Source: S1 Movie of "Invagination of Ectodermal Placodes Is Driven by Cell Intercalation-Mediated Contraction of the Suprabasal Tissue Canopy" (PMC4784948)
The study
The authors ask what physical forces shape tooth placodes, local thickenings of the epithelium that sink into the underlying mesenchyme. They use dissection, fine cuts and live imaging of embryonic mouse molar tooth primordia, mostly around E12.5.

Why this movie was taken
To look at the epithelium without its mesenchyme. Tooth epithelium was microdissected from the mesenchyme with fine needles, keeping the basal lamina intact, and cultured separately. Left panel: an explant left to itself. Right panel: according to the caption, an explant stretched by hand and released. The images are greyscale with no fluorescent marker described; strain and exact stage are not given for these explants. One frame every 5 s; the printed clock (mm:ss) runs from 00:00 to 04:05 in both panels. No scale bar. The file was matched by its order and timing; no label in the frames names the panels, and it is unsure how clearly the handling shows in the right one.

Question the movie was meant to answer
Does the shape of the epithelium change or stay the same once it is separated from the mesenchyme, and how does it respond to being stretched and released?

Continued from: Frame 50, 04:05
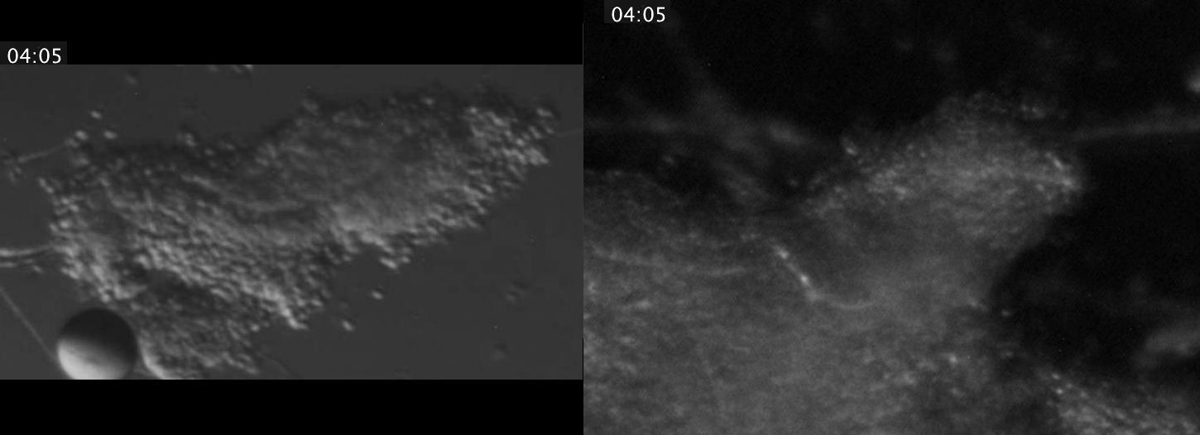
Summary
Embryonic tooth epithelium is a coherent sheet: junctions couple its cells, and the basal lamina probably helps carry load. From 00:00 to 04:05 the undisturbed explant keeps its curved ridge without mesenchyme. It is not static: its ends draw together throughout, quickly at first and then more slowly (about 1.5% by 00:35, 4% by 02:20, 5 to 6% by 04:05), while its middle bows the other way by about 3% of its length. Debris and fibres nearby stay almost still. The bend tightens slightly in this view and never unfolds.

The second explant's images run only from 00:25 to 03:40; before and after, its picture is held. From 00:25 to 02:20 its lobe shortens by 3 to 5% and swings slightly, while fibres outside stay still. The whole preparation shifts at 02:25 to 02:30. At 02:35 and 02:40 the lobe is bent down, beside a dark, straight-edged wedge that is probably the out-of-focus instrument. By 02:45 the wedge is gone and more than half of the upper margin's displacement is undone; by 02:50 about four fifths. The tip recovers more slowly, over roughly 20 seconds and with a longer tail, and at 03:40 still lies about 4% of the lobe's length from its 02:20 position. Fast then slow return fits a viscoelastic sheet, with elastic stress probably stored in cytoskeleton and lamina and slowed by friction within and between cells. Cell rearrangement is unlikely to explain the fast part.

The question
Partly answered. The isolated epithelium keeps its bend over four minutes and even bows a little further (left panel, 00:00, 01:45, 04:05), so continuous support from mesenchyme is not needed on that timescale. Unbending before recording, or change over hours, is untested. The handled explant largely regains its form instead of staying deformed (right panel, 02:20, 02:40, 02:50, 03:40), which supports elastic behaviour with a slower tail. However, release falls between frames, blur hides the peak, the visible deformation is more bending than proven lengthening, and the recording ends before a plateau. The movie cannot separate passive elasticity from actomyosin tension, and it shows one explant of each kind.

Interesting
1. The undisturbed explant shortens and bows further. In tooth buds, suprabasal cells are reported to pull inward on the basal cells around them and bend the epithelium, and removing mesenchyme left salivary placodes more invaginated (PMC7217937); myosin II is needed for incisor invagination (PMC11192418). Such tension, once freed from resistance, could explain what is seen. But in a companion movie a tooth slice cut on both sides also narrows by about 4 to 5% while described as not flexing, so shortening alone may be a general response to cutting. Moderate confidence in the movement, low in its cause; tilt is possible. Test: film in three dimensions from the moment of separation, with and without blebbistatin.

2. The second lobe draws in before handling at a rate similar to the undisturbed explant. A shared slow tension or relaxation after dissection is the simplest reading. At 00:25, though, its angle lies between those at 02:50 and 03:10, so the tail of an earlier, unseen stretch is also possible. Low to moderate confidence. Test: repeat measured stretches with fiducial beads and compare time constants, with myosin inhibited or the lamina digested.

3. The bright edge at the lobe's base returns in nearly the same place after handling. It may be a built-in hinge where cell shape, actomyosin or lamina differs. Low confidence, since focus changes its appearance. Test: image membranes, F-actin, phospho-myosin and laminin there, then cut across it and measure opening.

